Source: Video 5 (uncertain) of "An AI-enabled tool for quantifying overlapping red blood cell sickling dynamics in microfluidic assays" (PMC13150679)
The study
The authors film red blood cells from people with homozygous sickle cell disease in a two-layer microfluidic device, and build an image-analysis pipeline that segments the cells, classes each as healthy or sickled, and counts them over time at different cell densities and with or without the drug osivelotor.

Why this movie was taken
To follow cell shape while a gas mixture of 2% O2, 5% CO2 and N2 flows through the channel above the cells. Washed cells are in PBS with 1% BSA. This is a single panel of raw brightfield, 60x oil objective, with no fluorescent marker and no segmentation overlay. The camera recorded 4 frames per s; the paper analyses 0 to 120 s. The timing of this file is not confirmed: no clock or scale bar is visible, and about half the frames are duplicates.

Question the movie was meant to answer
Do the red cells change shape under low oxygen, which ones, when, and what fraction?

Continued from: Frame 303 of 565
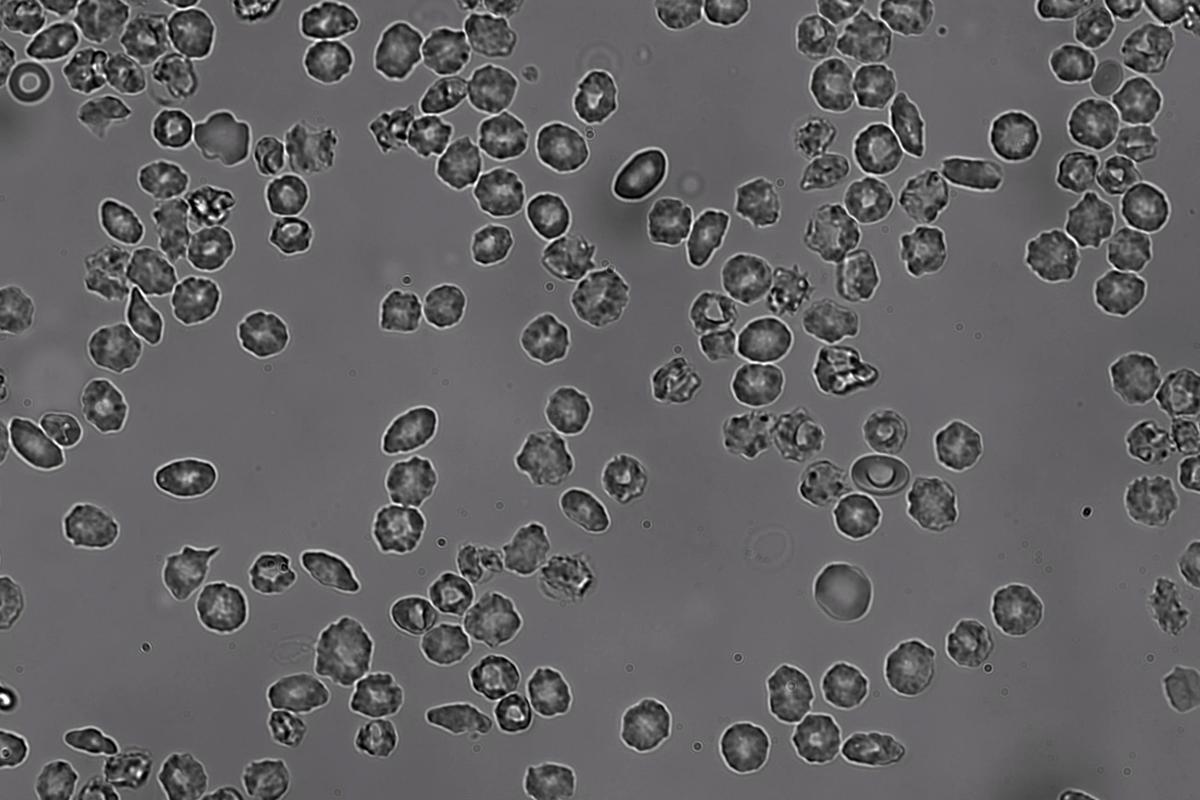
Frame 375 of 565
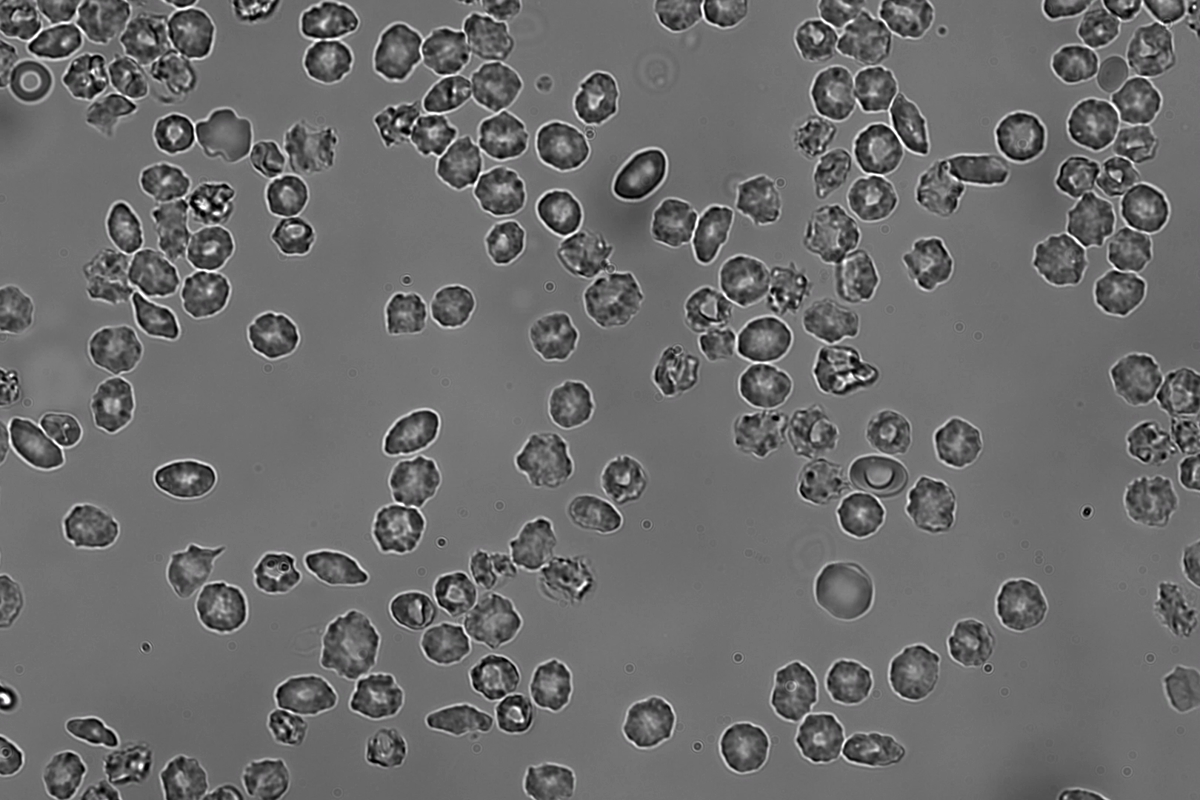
The population stays on its plateau, at about 95% affected: over a nominal 18 seconds no smooth cell sickles and no sickled cell recovers, so the polymer is not visibly melting. The small oval cell between the central and lower central groups, mottled since the first wave, briefly looks paler and loses its sharp rim along one side near the end. It turns slightly as it does so and keeps its mottling, so one edge is probably lifting out of focus rather than its fibres changing.

Other sickled cells also move as stiff bodies. A mottled, pointed cell in the upper right group swings upright and keeps its texture, and the teardrop turns until its tail looks shorter and blunter. Both fit set contents rocking rather than new fibre growth.

The oval target cell, large isolated disc, dark oval and clover-like cell remain smooth inside. So do a ringed target cell near the upper left edge and a small, pale cell wedged in the upper right group, though every larger cell touching the pale one has sickled. Their lasting resistance makes dilute or non-sickling haemoglobin more plausible than a merely average delay, but cannot separate these from drug protection.

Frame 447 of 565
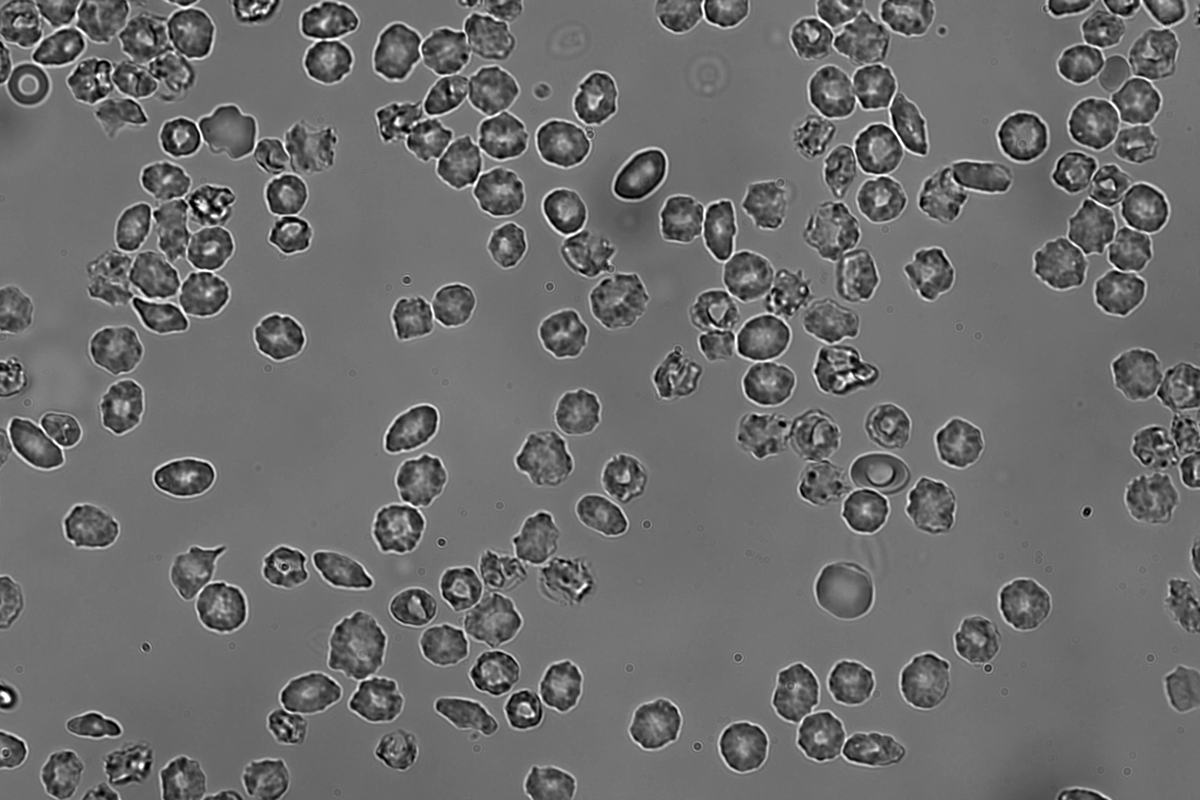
The population stays on its plateau, at about 95% affected: over another nominal 18 seconds no smooth cell clearly sickles and none clearly recovers. Oxygen is probably still low enough to keep HbS in fibres, and the gels behave as solids. The slender cell in the upper central pair and the pointed cell low in the field rock or turn while keeping their angular outlines, and the crumpled angular cell keeps its folds.

The small mottled oval that had blurred along one side regains a sharp rim after moving slightly, with the same mottling inside. Tilt therefore explains its brief paling, and its polymer persists.

The clover-like cell regains deeper lobes after its squarer phase, with an even interior, which supports a soft body without visible polymer. The oval target cell, the ringed target near the upper left edge, the dark oval, the small pale cell in the upper right group and the large isolated disc also stay smooth, so their resistance is persistent, although its cause remains open. The ghosts keep drifting, with no new lysis visible.

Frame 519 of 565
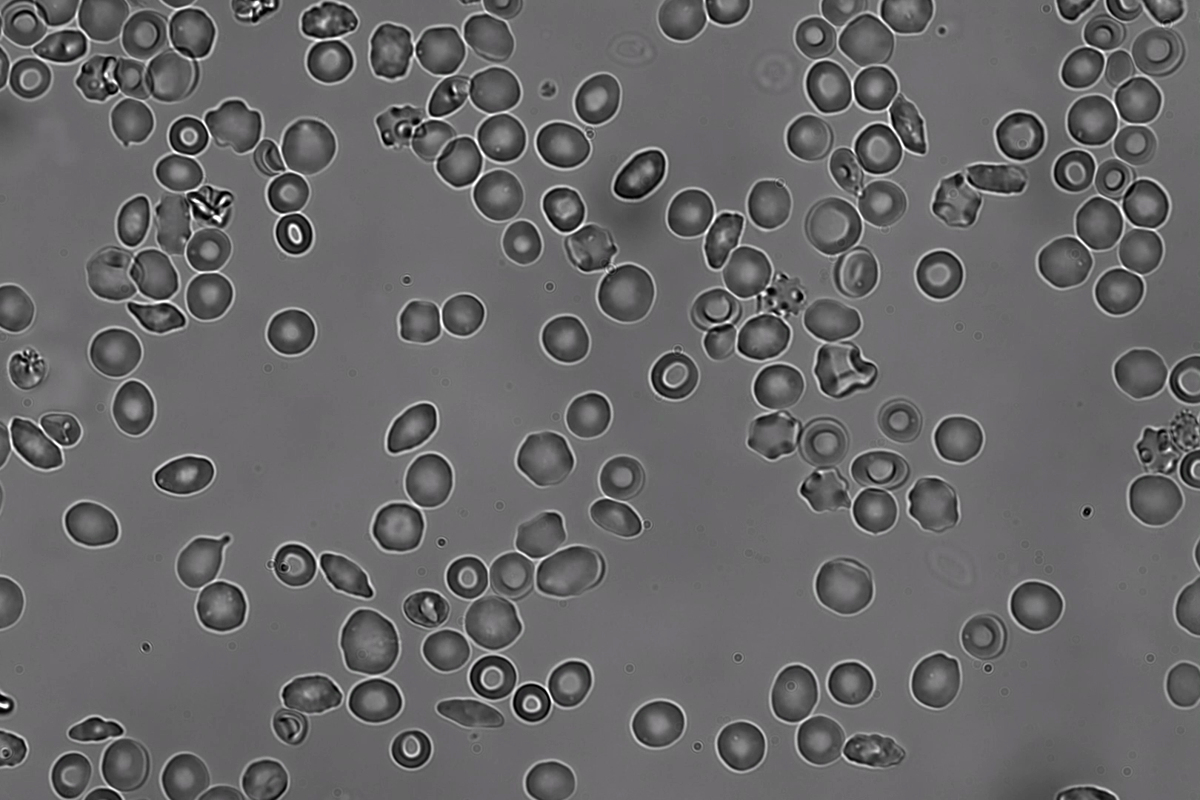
Most of the population now unsickles, probably because oxygen returned: HbS that binds it goes back to the R state, leaves the fibres, and the gel melts. Nothing visible changes for a nominal 12 to 13 seconds, then within about three and a half more most cells lose their mottling and scalloped rims, and discs, central dimples and target rings reappear. Melting needs no nucleation, which explains why it is faster and more synchronous than the sickling wave.

The recovery has a direction that the sickling lacked: cells toward the lower edge clear about a second and a half before those along the upper edge, as if oxygen reached that side first. On top of this sweep, cells that sickled early tend to clear late. Dense haemoglobin would do both, shortening the nucleation delay and leaving more polymer to dissolve. Pale late converters clear readily, and two crumpled cells in the lower central cluster reopen into a ringed cell and a broad oval, while slender, pointed cells clear later or keep some texture.

The late converters' condensed contents spread out again, making haemoglobin leakage unlikely in them. Fixed skeletons may explain why the teardrop's tail, the pointed ends and the angular central cell's corners persist. Its spiky neighbour regains separate bumps, so an underlying echinocyte form is plausible after all.

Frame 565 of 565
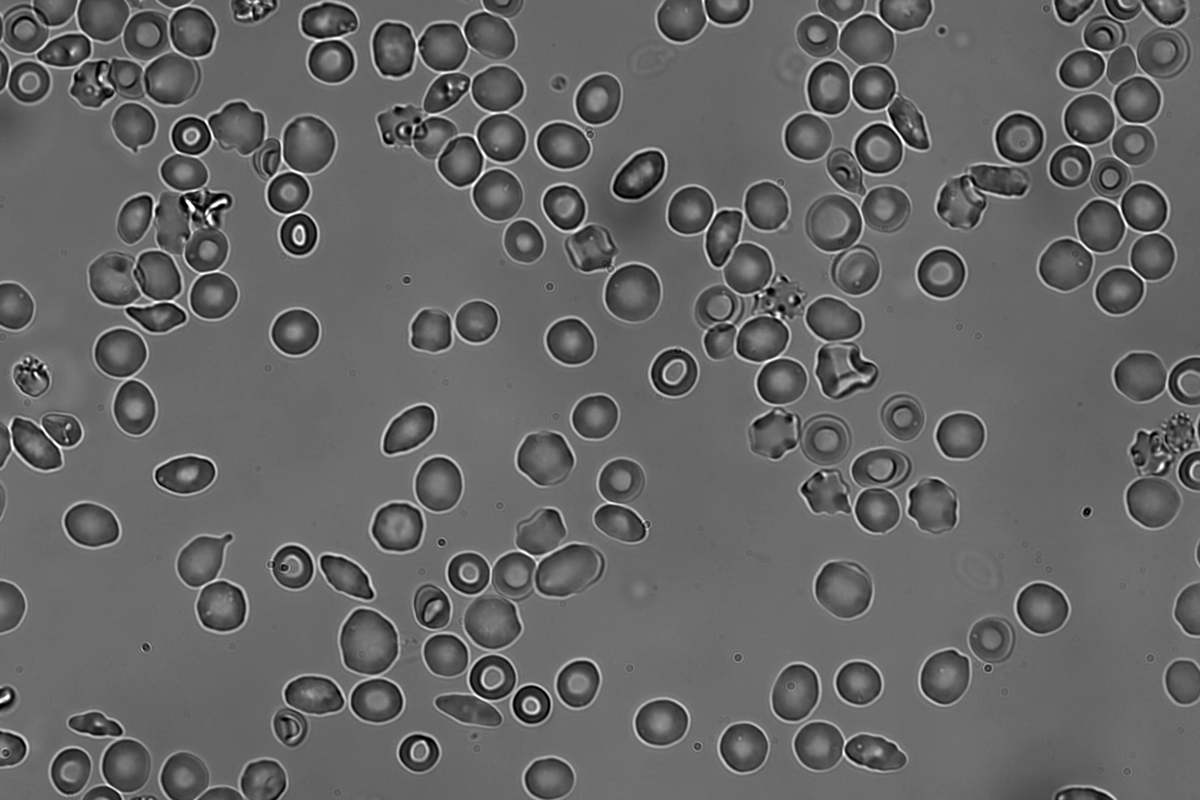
The population stays unsickled, and the last HbS polymer is probably dissolving in cells that cleared incompletely. No recovered cell sickles again over this nominal 11 to 12 seconds. The slender cell beside the upper central group loses its blotches and uneven rim but keeps a tapered end. The long cell at the bottom edge of the field and a lumpy oval low on the left also smooth out. Several of these stragglers were among the very first to sickle, so this slow tail fits dense haemoglobin with more polymer to melt, while the lasting points fit a remodelled skeleton.

A few cells become less round as they clear. The polygonal cell above the large oval gains a notched, star-like rim within a few seconds and holds it, so the softened membrane is probably relaxing to an echinocyte-like shape, though tilting could contribute. Some slender cells still look grainy.

Overall, more than nine-tenths visibly sickled and nearly all recovered, so most of the shape change was reversible. Among the companion recordings, three also sickle widely and one keeps most cells smooth; this sample behaves like the three, so it was probably untreated, although no label confirms it.

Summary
Each red cell holds concentrated haemoglobin S (HbS) inside a flexible membrane and spectrin skeleton. As oxygen leaves, HbS probably nucleates fibres after a cell-specific delay; these then multiply quickly and roughen or fold the cell. At a nominal, unconfirmed 4 frames per s, the cells stayed quiet until at least frame 15 (3.5 s), and about ten had roughened by frame 51 (12.5 s). Among about 130 cells whose change could be timed, nearly half had converted by frame 71 (17.5 s), about 85% by frame 99 (24.5 s) and about 95% by frame 153 (38 s). The last clear converter changed near frame 207 (about 52 s); the late ones condensed their contents inside a thin envelope. A plateau with no confirmed further sickling followed. Clearing began near frame 500 (125 s) and most cells cleared within about 3.5 s, lower edge first, probably because oxygen returned and the fibres melted. Stragglers cleared by frame 565 (141 s), and many original discs, target rings and corners reappeared.

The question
The movie largely answers this. Red cells do change shape, and the change is largely reversible: frames 1, 71, 155, 265 and 565 show mostly smooth, nearly half, over nine-tenths, about 95% and recovered states. Discs, target cells, the teardrop and already abnormal cells all converted. Two target cells (one oval, one near the upper left edge), the dark oval, the large isolated disc, the clover-like cell and a small pale cell kept smooth interiors; a few dense, pointed cells changed too little to score. Exact times and oxygen in the channel are uncertain, because there is no clock or gas record. Osivelotor was probably absent. By one texture measure, which misses some ringed cells, sickling peaked at about 80% here, 75–90% in three companion recordings and only a quarter in the fourth. The fourth fits drug protection better; a companion just as crowded sickled widely, so crowding alone does not explain it. The files carry no labels, so this is an inference.

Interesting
1. Early cells melt late. Cells that sickled first were darker on average, no smaller in outline, and cleared later once their position was allowed for. Dense haemoglobin would shorten the delay and leave more polymer to dissolve. I am fairly confident, though darkness also reflects thickness, and in small volumes the first nucleus forms by chance (PMC7003899), which adds scatter. Repeated gas cycles would separate a fixed order from chance; fetal haemoglobin staining, density fractions and single-cell absorption would test the cause.

2. Sickling has no direction but melting does. Neighbours converted at unrelated times, with no front across the field; on recovery, cells at the lower edge cleared about 1.5 s before those at the upper edge. Nucleation probably hides small oxygen differences that melting, which needs no nucleation, reveals. Confidence is moderate; an oxygen sensor in the channel, or gas flow reversed, would test it.

3. The crumpled, angular cell and teardrop regain their corners or tail, and condensed contents refill their envelopes. The skeleton probably keeps shape memory through one cycle, without major leakage. I am fairly confident. Test with repeated cycles, spectrin labelling and single-cell haemoglobin absorption.

